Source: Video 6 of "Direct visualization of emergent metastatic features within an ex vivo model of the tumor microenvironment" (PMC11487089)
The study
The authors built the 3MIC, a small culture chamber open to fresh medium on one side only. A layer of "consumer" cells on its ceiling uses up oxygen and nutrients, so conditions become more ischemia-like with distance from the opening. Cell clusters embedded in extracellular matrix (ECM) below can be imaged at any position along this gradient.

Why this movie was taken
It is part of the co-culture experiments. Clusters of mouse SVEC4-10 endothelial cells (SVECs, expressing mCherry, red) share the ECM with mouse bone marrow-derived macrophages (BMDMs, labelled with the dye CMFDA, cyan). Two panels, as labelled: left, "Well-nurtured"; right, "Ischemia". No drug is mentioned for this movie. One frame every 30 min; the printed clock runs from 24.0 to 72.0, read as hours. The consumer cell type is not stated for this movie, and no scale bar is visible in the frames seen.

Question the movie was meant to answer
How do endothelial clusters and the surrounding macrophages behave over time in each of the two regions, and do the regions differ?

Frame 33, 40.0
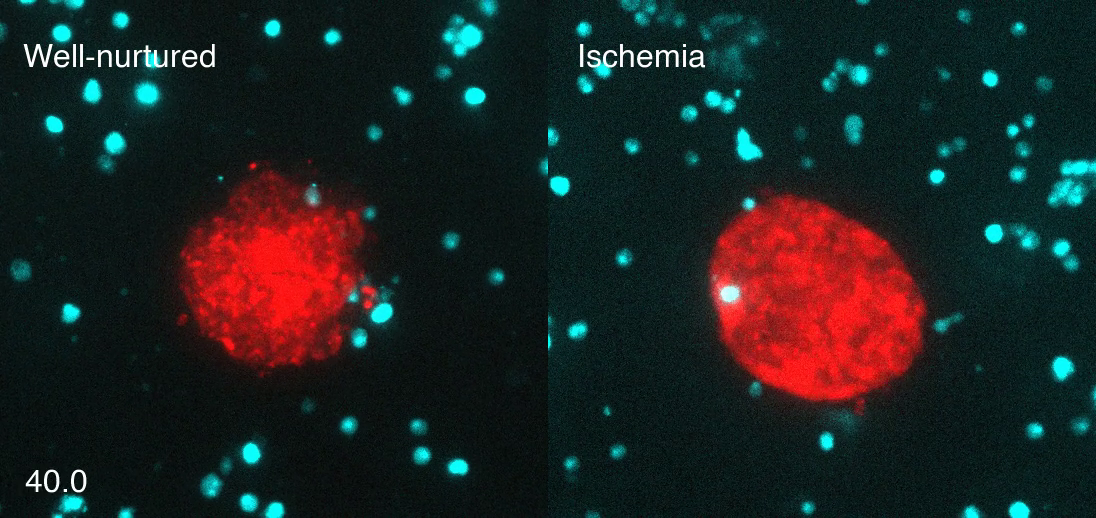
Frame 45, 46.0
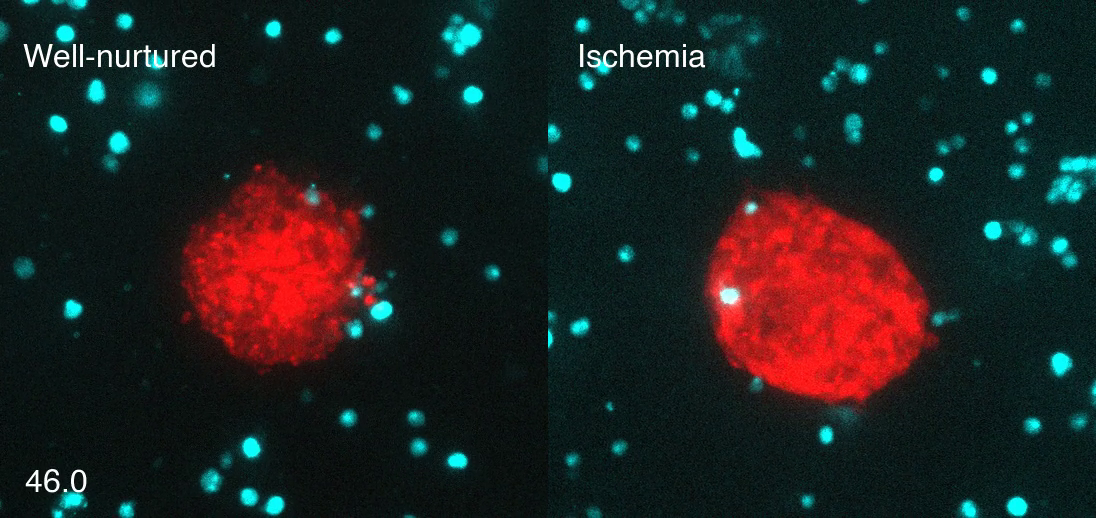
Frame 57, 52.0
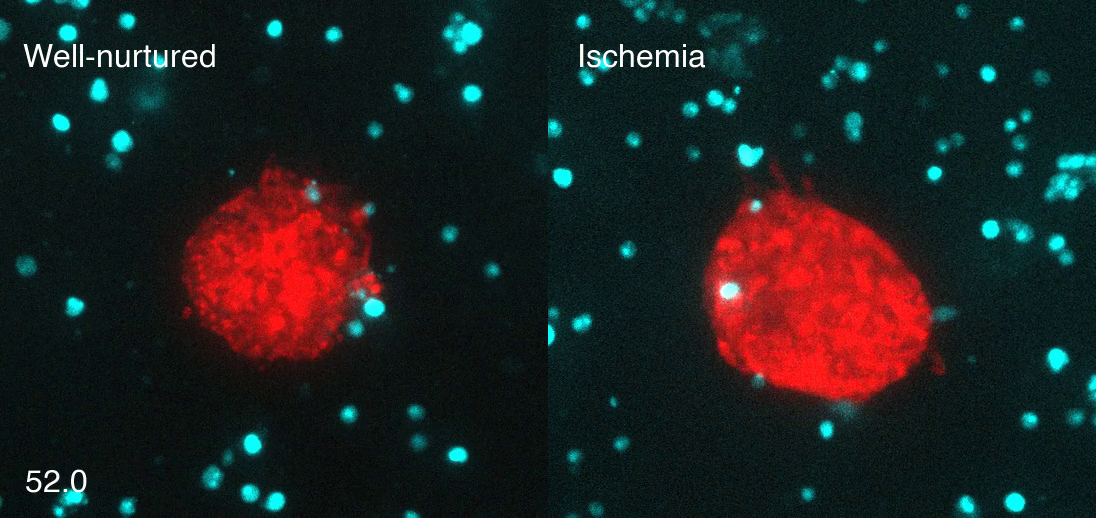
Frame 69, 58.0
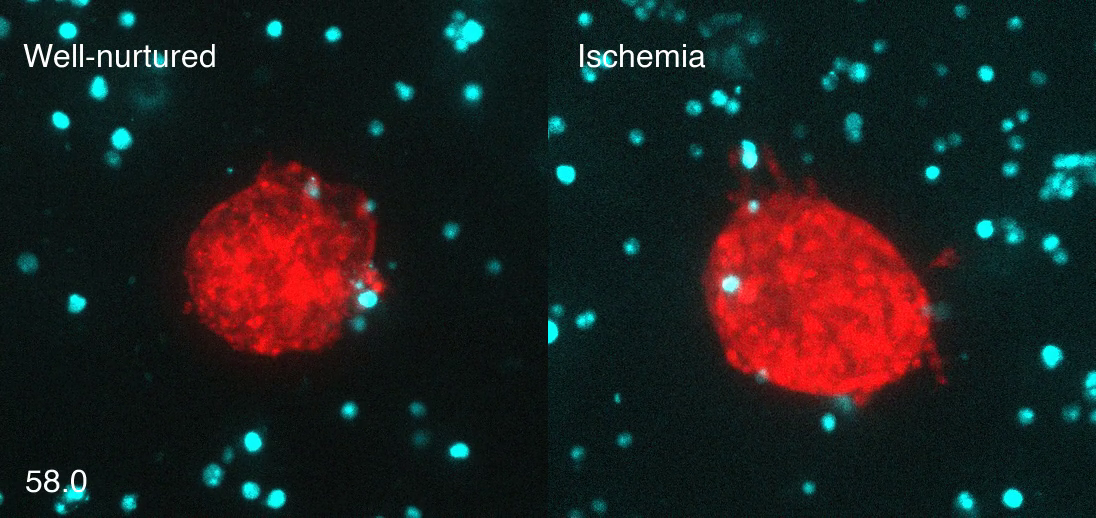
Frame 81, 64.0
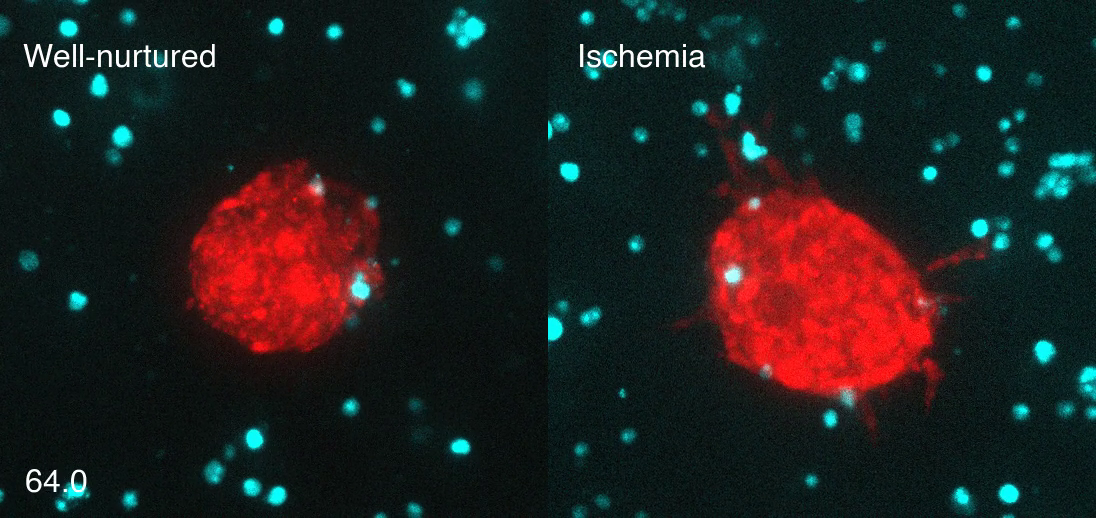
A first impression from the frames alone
After a long quiet period, the ischemic cluster passes through scalloping, spikes and sustained multi-site invasion, while the well-nurtured cluster compacts. Seen: the ischemic margin is smooth to about 34 h, reshapes from 40 h, is scalloped at 46 h, carries spikes from about 44-47 h and has strands at several separate sites by 58-64 h that are still present at 72 h. Short points on the well-nurtured cluster from about 50 h merge or retract. Inference: well-nurtured SVECs can start protrusions too, so the regions may differ in whether protrusions are stabilized rather than in whether they begin. The long delay suggests a slow transcriptional response or build-up of a soluble factor. Region, macrophage number and starting cluster state are confounded because there is one cluster per region.

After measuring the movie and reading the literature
Starved vessel-cell cluster sprouts late; sprouts mostly last
In one movie, a ball of vessel-lining cells in the starved part of the chamber stayed smooth until about 39 hours and then grew mostly lasting sprouts, while a ball in the fed part had only short bumps that nearly all disappeared; the paper already reports the contrast but not the timing or lifetimes.

First, what is missing. Each region has one cluster, there is no macrophage-free or inhibitor arm in the movie, and no oxygen, HIF or VEGF readout. So cause and lag cannot be tested here.

The late ischemic sprouting is real. Thin red structure outside the body is 0 px at 24, 30 and 36 h, 178 at 42 h, 663 at 48 h and 8122 at 72 h, while body brightness is flat after 36 h. Frames show a smooth edge, irregularities, then spikes and strands on several sides. Of 7 new extensions, 5 last to the end and 2 are lost at about 42 h.

The well-nurtured cluster behaves differently, but what its bumps are is uncertain. The same blind count finds 11 new extensions, none beyond 31 px, and only 1, born at 70.5 h, is there at the end. Seven others were present by 26 h, so the rough edge does not begin at 50 h. By eye most are rounded cells or fragments absorbed by a smoothing edge, with one thin tip that vanishes. Area falls non-monotonically, partly through possible dimming.

This count went against my earlier reading. I had said that births are far more numerous in ischemia; they are not (7 versus 11). The first reader's idea, that regions differ in keeping protrusions, agrees with 5 of 7 versus 1 of 11. It is not shown, because well-nurtured bumps may not be protrusions. I put it at 0.25, against 0.45 for a difference in starting true sprouts.

Other movies limit both the delay and the compaction. Video 8 ischemic SVEC/tumour clusters spread by 34-36.5 h. In Video 7 an ischemic tumour cluster has a spike near 16 h, and the well-nurtured one extends from about 25.5 h, ending at 1716 px against 3694 in ischemia. Well-nurtured Video 8 also rises, from 963 to 5932 px outside the core against 953 to 14,477, though core loosening contributes. Video 1 was viewed, not measured. More invasion in ischemia repeats in 3 of 3; the long quiet phase and the retracting fed cluster in 0 of 3. None is an SVEC-only control.

The paper reports the main contrast, the macrophage requirement and the linifanib block. Untreated clusters vary widely in Fig 6B, and one macrophage-free distal cluster in S6A has short points. I found no kinetics or lifetimes in the text or review file. Soluble stimulation of sprouting by microglia and hypoxia-enhanced spheroid sprouting are known.

I conclude that this is the paper's sprouting effect seen in time (0.8). The new part is one cluster's time course and a persistence count. Many SVEC clusters filmed from time zero, with membrane-resolved protrusions, would decide between starting and keeping.

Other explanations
1) Regions differ in keeping protrusions, not starting them (first reader). For: 5 of 7 ischemic versus 1 of 11 well-nurtured new extensions last; 5 of 5 versus 0 of 3 at 25 px. Against: well-nurtured events are at most 31 px and mostly look like loose rounded cells or margin relief, so the denominators may not be comparable; births late in the movie cannot be scored for lifetime; one cluster each; V7 well-nurtured tumour clusters keep protrusions while some spikes go. Probability 0.25.
2) Regions differ in starting true invasive sprouts; well-nurtured bumps are another thing (rounding up and absorption). For: appearance; only ischemic ones become long strands. Against: the blind count shows no shortage of well-nurtured starts; at least one thin tip looks like a start. Probability 0.45. Remaining 0.3: both, or cannot be separated.
3) Fixed slow delay from transcription or factor build-up. Against: V8 ischemic SVEC-containing cluster spreads by 34-36.5 h (95th-percentile radius 82.5 px at 29 h, 97.7 at 34 h, 111.8 at 36.5 h) with thin cyan processes visible by 31.5-35.5 h; V7 ischemic tumour cluster has a visible spike near 16 h. Tumour cells make these unmatched. As one contributor to the lag: 0.3, untested.
4) Starting state or macrophage density: segmented cyan objects 39 well-nurtured versus 51 ischemic at 36 h, 26 versus 47 at 72 h, affected by dye loss and display. As main cause 0.15.
5) Artefact for ischemic sprouts: below 0.03. Dimming contributing to compaction: about 0.4.

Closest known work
PMC11487089 (source, passages opened): the same movie and the same endpoint contrast, plus macrophage requirement and linifanib block. Left as new: only the time course and the 5-of-7 versus 1-of-11 persistence count, from one cluster each. PMC3018482 (passages opened): nearest outside the source; microglia embedded in collagen raise aortic-ring sprouting by soluble product before contact. Same idea of soluble macrophage-lineage stimulation; differs in cells, no metabolic gradient, and VEGF-A inhibition did not block it. PMC11729260 (passages opened): hypoxia raises number and length of endothelial spheroid sprouts via ROS, independent of HIF; no macrophages, sprouts established beforehand. PMC9093605 (not opened): automated spheroid sprouting tool. Carmona-Fontaine 2017, cited by the source for hypoxia plus lactate to VEGFA to tubes: not found, not opened.

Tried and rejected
Withdrawn after counting: 'births far more numerous in ischemia' (7 versus 11) and 'ischemic extensions begin at new sites only'. Corrected: no transient well-nurtured protrusions elsewhere; V7 well-nurtured shows spikes that go (top spike at 31-37 h is no longer a spike at 49 h). First extension measure saturated from bleed-through and label; a second gave no output; the third kept label residue in the well-nurtured panel, fixed in a check. Positive control: it detects the visible ischemic strands. V8 core measure also counts a loosening core, so its well-nurtured rise may not be sprouts. Macrophage attraction by tips not tested.

